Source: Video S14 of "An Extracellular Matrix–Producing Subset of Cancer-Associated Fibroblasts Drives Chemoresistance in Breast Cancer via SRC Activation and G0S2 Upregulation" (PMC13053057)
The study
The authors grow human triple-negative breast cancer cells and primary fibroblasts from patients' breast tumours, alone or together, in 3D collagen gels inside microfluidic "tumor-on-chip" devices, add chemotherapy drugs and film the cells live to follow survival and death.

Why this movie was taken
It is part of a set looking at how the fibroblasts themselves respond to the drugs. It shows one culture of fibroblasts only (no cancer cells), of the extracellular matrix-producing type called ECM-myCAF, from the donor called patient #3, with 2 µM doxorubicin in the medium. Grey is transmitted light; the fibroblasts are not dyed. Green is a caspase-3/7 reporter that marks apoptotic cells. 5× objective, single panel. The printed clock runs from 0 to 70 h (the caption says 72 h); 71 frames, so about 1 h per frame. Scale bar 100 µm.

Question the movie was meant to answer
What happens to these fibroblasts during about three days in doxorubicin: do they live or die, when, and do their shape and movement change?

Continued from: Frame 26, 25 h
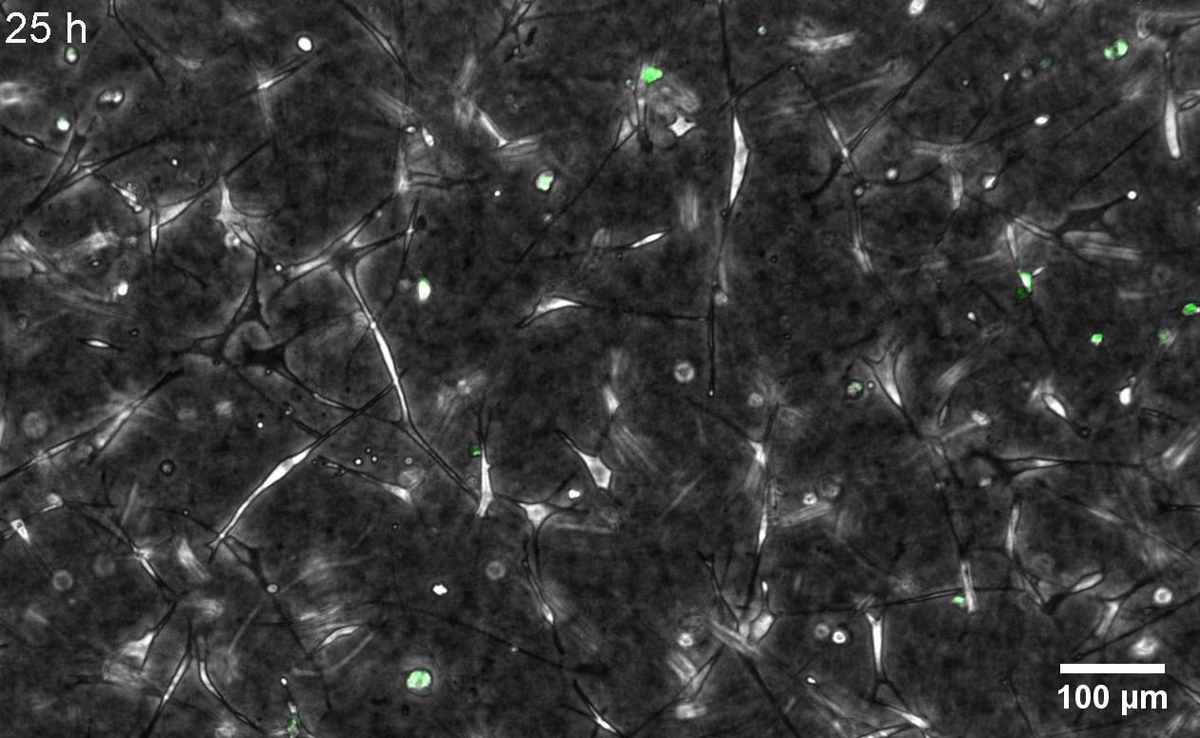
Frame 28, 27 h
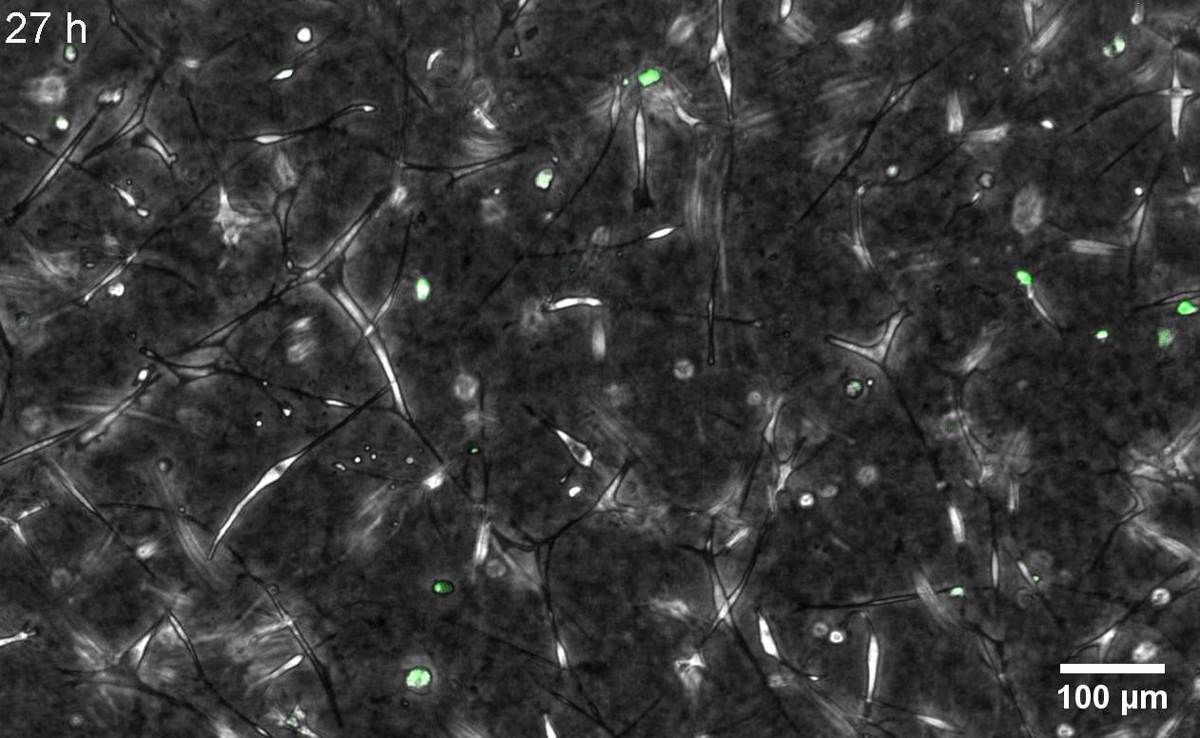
Apoptosis continues one cell at a time, and the clearest new case shows collapse coming before the caspase-3/7 signal. Between the centre and the lower edge, a compact, bright, unlabelled body becomes two-lobed at 26 h, then turns caspase-positive at 27 h while losing its bright refraction. It had already shrunk, so the reporter may mark a late stage here; the lost refraction could mean a leaking membrane, though a focus shift is possible. Compact unlabelled bodies may therefore include dying cells the reporter has not yet marked.

The two right-hand bodies labelled at 25 h stay positive, supporting real deaths, while the upper-right fragments dim. The lower-left cell that had drawn in around labelled specks is a star-shaped body with arms by 27 h, the specks still at its middle. That argues against a completed apoptosis and for a living cell that carries the signal.

Most survivors still rebuild their processes: the dark-bodied cell left of centre stretches, then gives way to a paler, flatter shape, and a V-shaped cell right of centre spreads its arms. The central spindle slides away, leaving its labelled bead behind, which strengthens the debris reading. One long spindle left of centre barely moves, but two hours is too short to call that arrest.

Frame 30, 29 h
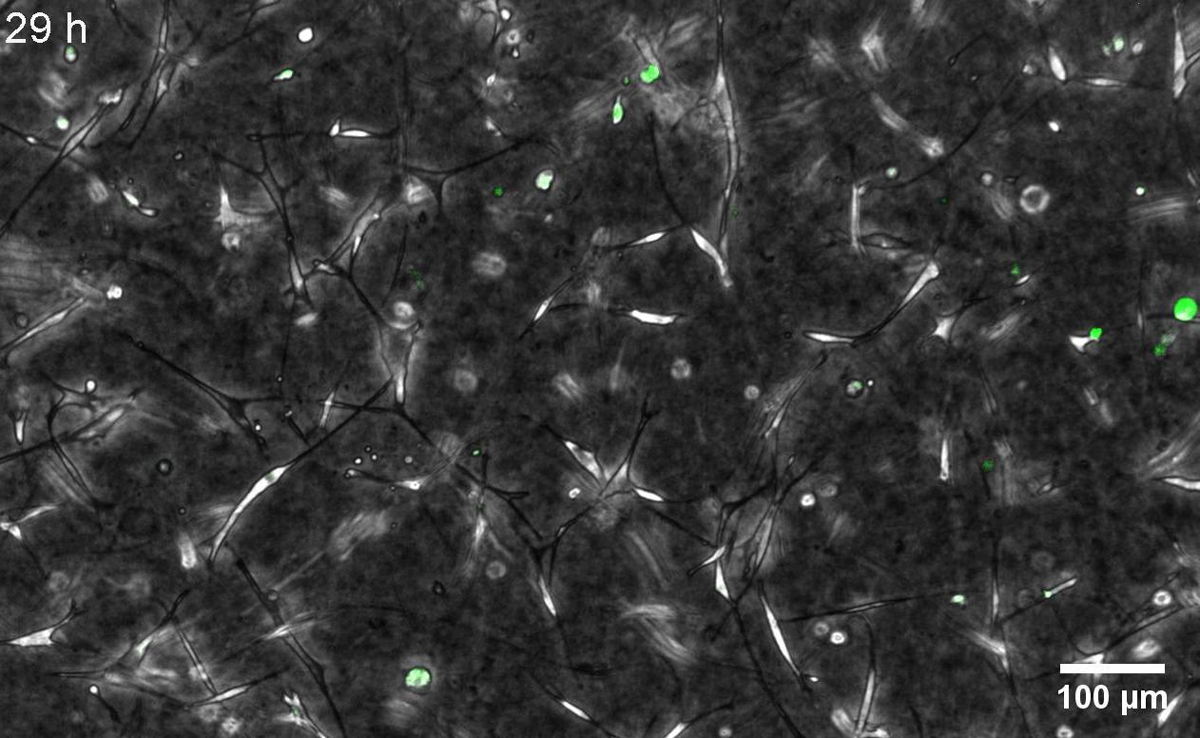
Apoptosis is still taking scattered ECM-myCAFs, and dying cells now show how briefly the caspase-3/7 signal can last. Left of centre, a compact labelled body loses its refraction at 28 h as its signal spreads into a larger, two-lobed shape, then leaves only faint specks at 29 h. Membrane rupture and reporter leakage (secondary necrosis) probably explain this, though drift out of focus is possible. The body that turned positive at 27 h nearer the lower edge loses its label within an hour, leaving a small dark remnant. At the right edge, a labelled body instead swells into a bright sphere by 29 h, making late swelling plausible for the earlier lower-right cell too.

Near the top centre, a small, already narrowed cell becomes positive only at 29 h, again suggesting that collapse precedes reporter activation.

Most survivors remain motile: the V-shaped cell right of centre stretches into an arc. The long spindle left of centre barely shifts, still too little evidence for arrest, but at 29 h a faint signal first fills an oval, nucleus-sized region inside its extended body.

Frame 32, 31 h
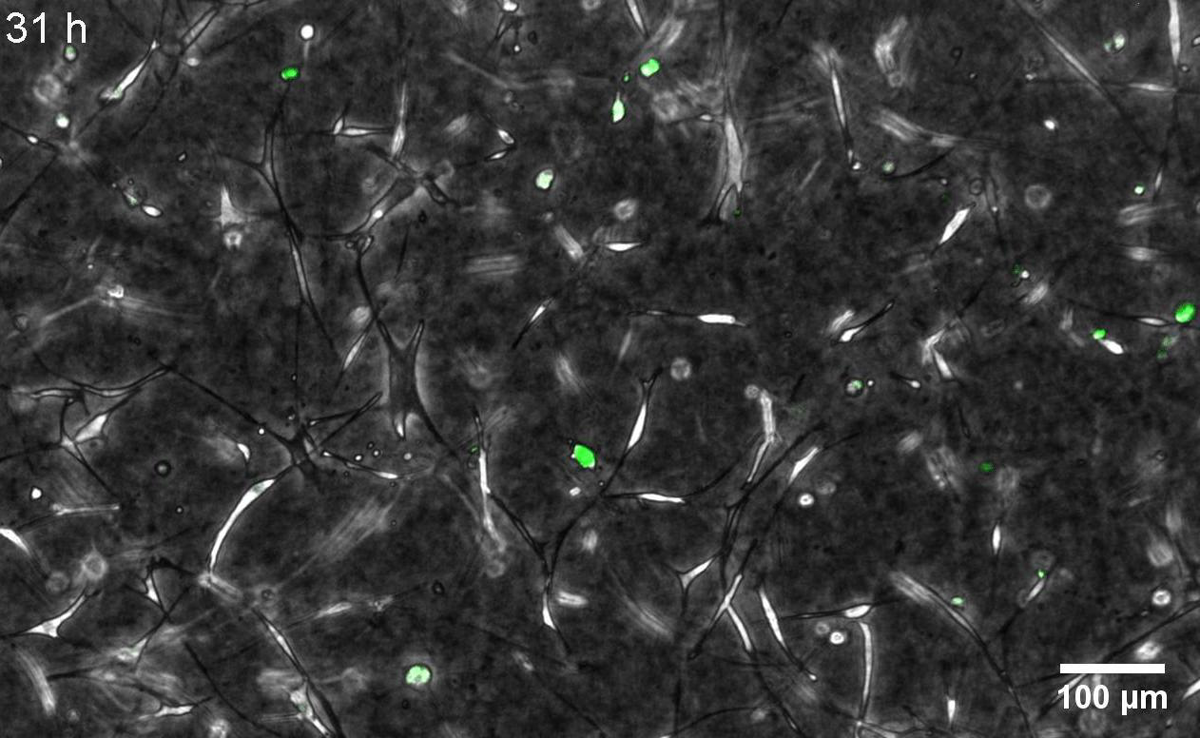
Caspase-dependent death is still claiming individual ECM-myCAFs, and the newest one ran very fast. Near the centre, a bright, spread cell with tapering processes at 29 h is a compact, caspase-3/7-positive body with small beads beside it at 30 h, and brighter and blunter at 31 h. Collapse and caspase activation fall within the same hour here, so the unlabelled compact stage seen in some cells is either brief or not universal.

At upper left, the compact, weakly labelled cell loses its bright refraction at 31 h as its label intensifies, probably a late stage. The swollen right-edge sphere shrinks and becomes oval.

Survivors remain mobile. The arc right of centre comes apart into two bodies, so what I called one stretched cell was probably two touching cells. Left of centre, a narrow cell spreads into a broad, four-cornered body, too recent to suggest senescent flattening. The slow spindle beside it merely bends, its faint oval of signal still inside. At the lower-left edge, the cell with labelled specks keeps them while it rebuilds a pronged, spreading body, so a weak caspase signal does not always end in death.

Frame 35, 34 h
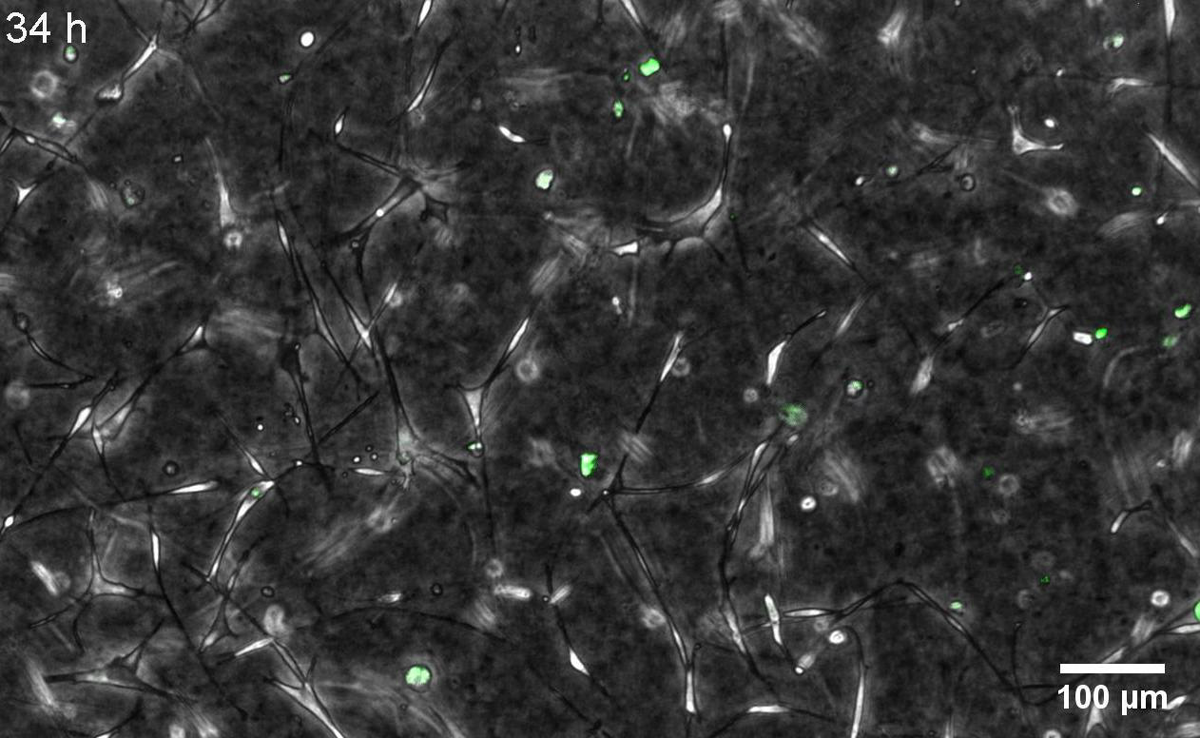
Apoptotic ECM-myCAFs are reaching late stages while their neighbours keep migrating. The central dying cell stays compact through 32 h, swells at 33 h, then collapses to an irregular remnant at 34 h, as membrane failure (secondary necrosis) could produce. This supports late swelling as a recurring stage here. Near the top centre, a labelled teardrop loses refraction at 33 h and then shrinks; the upper-left label fades to a speck.

Right of centre, diffuse caspase-3/7 signal builds gradually from 31 to 34 h, perhaps a new death deeper in the gel. A labelled body also appears at the lower-right edge at 34 h, possibly drifting in. In the slow spindle left of centre the signal strengthens from 32 h into a compact, nucleus-sized oval inside the body, while the cell stays extended. Slow, sublethal caspase activity or an engulfed corpse would fit; doxorubicin, itself fluorescent and concentrated in nuclei (PMC3645747), might contribute, although most cells show nothing.

Survivors still pull and steer: two central bodies travel along processes that share a persistent junction, and a broad cell near the top bends into a many-armed sheet. The lower-left cell that carried labelled specks is unlabelled and well spread by 33 h, a clear survivor. The four-cornered body loses its shape by 34 h, so it was not lasting senescent flattening.

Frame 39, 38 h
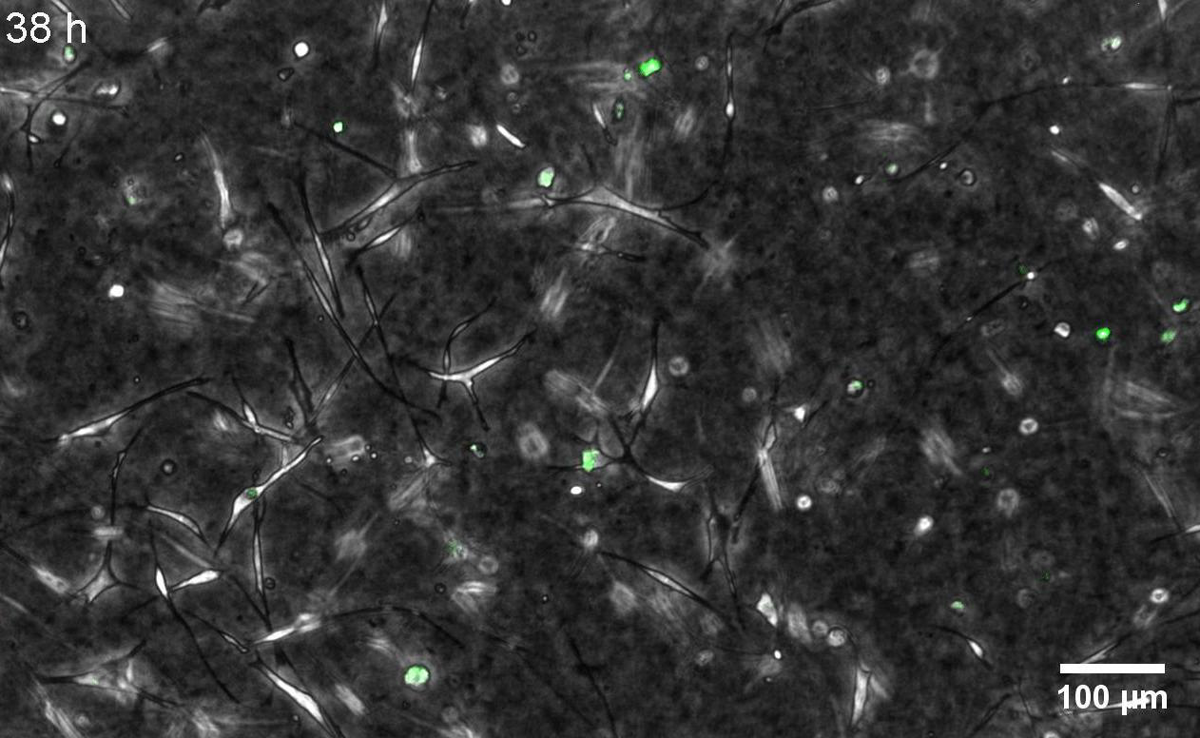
Caspase-positive deaths continue one at a time, while most in-focus ECM-myCAFs left of and around the centre remain motile. The diffuse signal right of centre swells and brightens at 35 h, then vanishes by 36 h. Membrane rupture with reporter loss would fit, supporting a short-lived death there. A small, compact upper-left body becomes caspase-positive at 36 h and stays so. Left of centre, a spread cell with a faint speck at 35 h pulls into a stubby, pronged body, then blurs around weak labelled specks by 38 h. It may be dying or simply moving out of focus, so I leave its fate open.

The slow spindle's labelled oval stays inside the cell body while its extended processes reorient. The signal is therefore in or tightly held by the cell, and neither motility arrest nor collapse has followed nine hours of it.

The lower-right edge body disappears within an hour, so I would not count it as a death.

Survivors still steer: the broad top cell straightens into a long spindle, and the central junction persists as its neighbours reshape, one process apparently reaching the labelled remnant. Fewer spread cells are in focus on the right, from death or migration out of plane.

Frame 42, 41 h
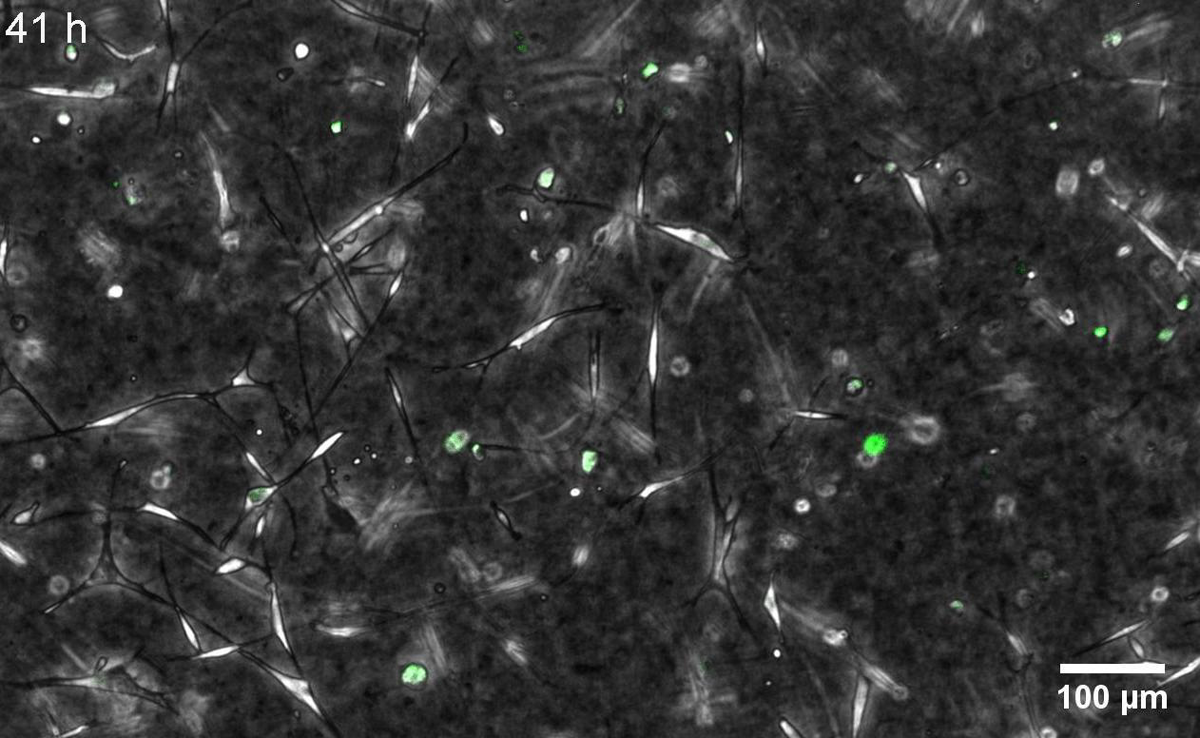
Apoptosis keeps taking single ECM-myCAFs while survivors migrate freely. Right of centre, a rounded body becomes strongly caspase-3/7-positive at 39 h and is still bright at 41 h, the strongest new death here. Left of centre, a two-lobed body beside an older labelled remnant appears weakly positive at 40 h and brightens by 41 h; it probably collapsed within an hour or rounded up just out of focus. Farther right, a rounded, bright-rimmed body that was unlabelled at 38 h lights up only at 39 h and is a pale ghost from 40 h. Signal and lost refraction coincide, so this is probably a real death whose reporter leaked within an hour, and hourly frames must miss others like it.

The labelled oval in the slow spindle has widened to fill much of a shortened cell body, while a neighbouring spindle pulls away. Caspase activity may be rising slowly in that cell, or it may have engulfed a dying neighbour.

Survivors still reshape: the three-pronged central cell elongates and moves off, and the long-lived central junction comes apart. At upper right a spread cell enters focus, so movement through depth explains part of that side's apparent thinning.

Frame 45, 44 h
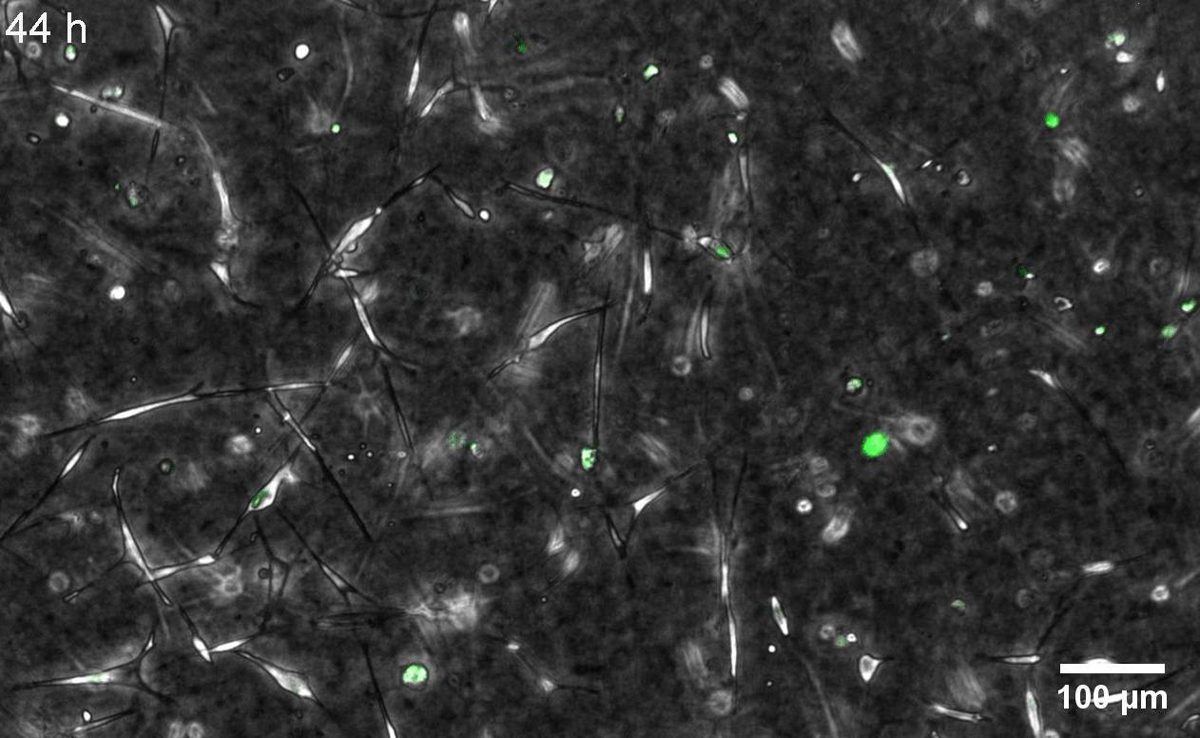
Dying ECM-myCAFs are passing through late apoptosis within hours, while surviving cells keep migrating. The two-lobed body left of centre swells into an evenly caspase-3/7-positive sphere and loses refraction at 42 h, dims at 43 h and leaves only specks at 44 h. Membrane failure with reporter leakage (secondary necrosis) probably explains this. The bright body right of centre, however, keeps its label from 39 to 44 h, so clearance varies widely.

At lower right, a blunt-ended body turns positive at 42 h and is reduced to a faint ghost by 43 to 44 h. At upper right, a small, compact body that was almost unlabelled until 43 h swells, loses refraction and brightens at 44 h. Above centre, a spread cell gains an oval of signal inside its body from 42 h and shortens by 44 h without rounding up; it could be entering apoptosis, but the slow spindle shows that such a signal need not kill.

That slow spindle spreads again around its own labelled patch, which has strengthened severalfold since 32 h. A cell this active is not executing a normal apoptosis, so sublethal caspase activity or engulfed remains are the better readings. Nearby, a spindle's process shifts from one labelled remnant toward another, showing active protrusion.

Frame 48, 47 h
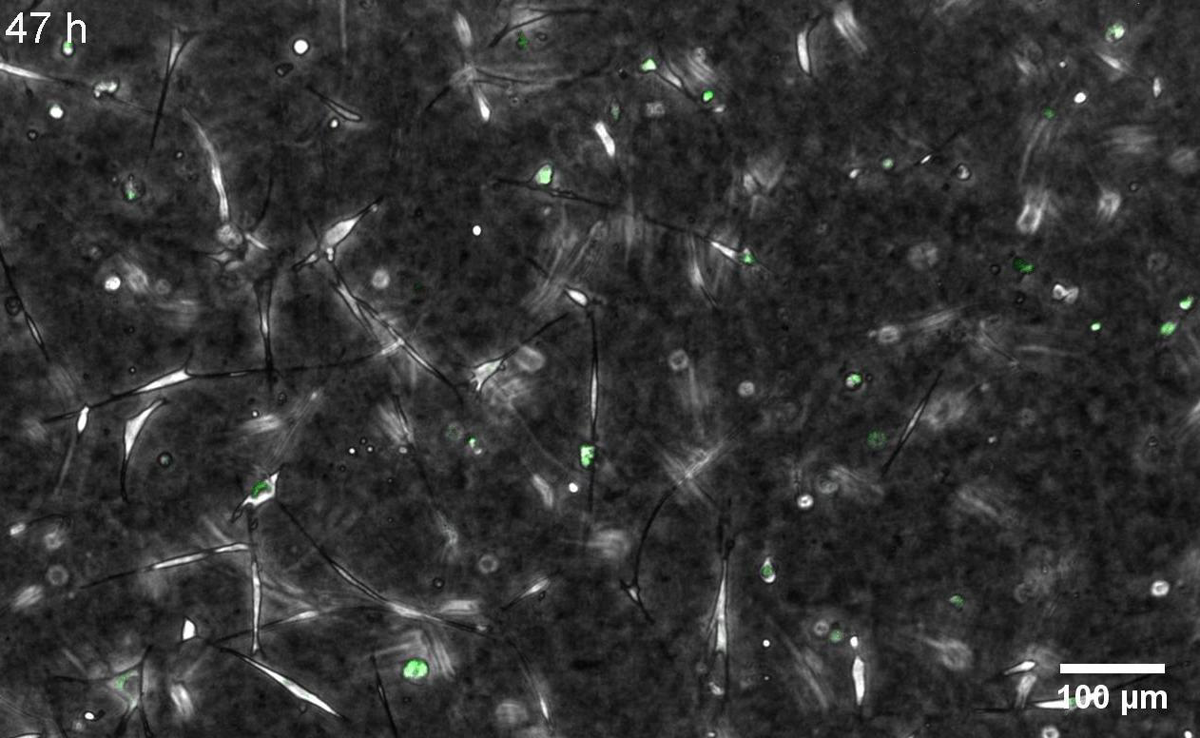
Apoptosis still picks off single ECM-myCAFs, and a new case right of the lower centre shows collapse ahead of caspase activation. An unlabelled, tapered body shortens from 44 to 46 h into a small teardrop, and becomes caspase-3/7-positive only at 47 h. The long-bright body right of centre dims into a ring by 46 h and is faint at 47 h, and the upper-right body also fades. Both suggest reporter leakage or breakdown late in death.

Living cells seem to handle some of the remains. Near the top, a labelled bead shifts tens of micrometres beside a spindle that has just moved in, so it is probably being pulled or carried. Farther right, a spindle leaves a labelled bead behind.

Other signals travel inside living cells. The cell above centre that gained signal at 42 h narrows into a spindle and advances with the label in its leading part, and a spindle near the centre shows a labelled oval at 45 to 46 h, then spreads and pales. Left of centre, the cell with the persistent labelled patch loses its long processes by 47 h and becomes short and pronged. It has rebounded before, so this is not yet death. Unlabelled survivors remain motile: a nearby branched cell narrows into a crescent, then broadens.

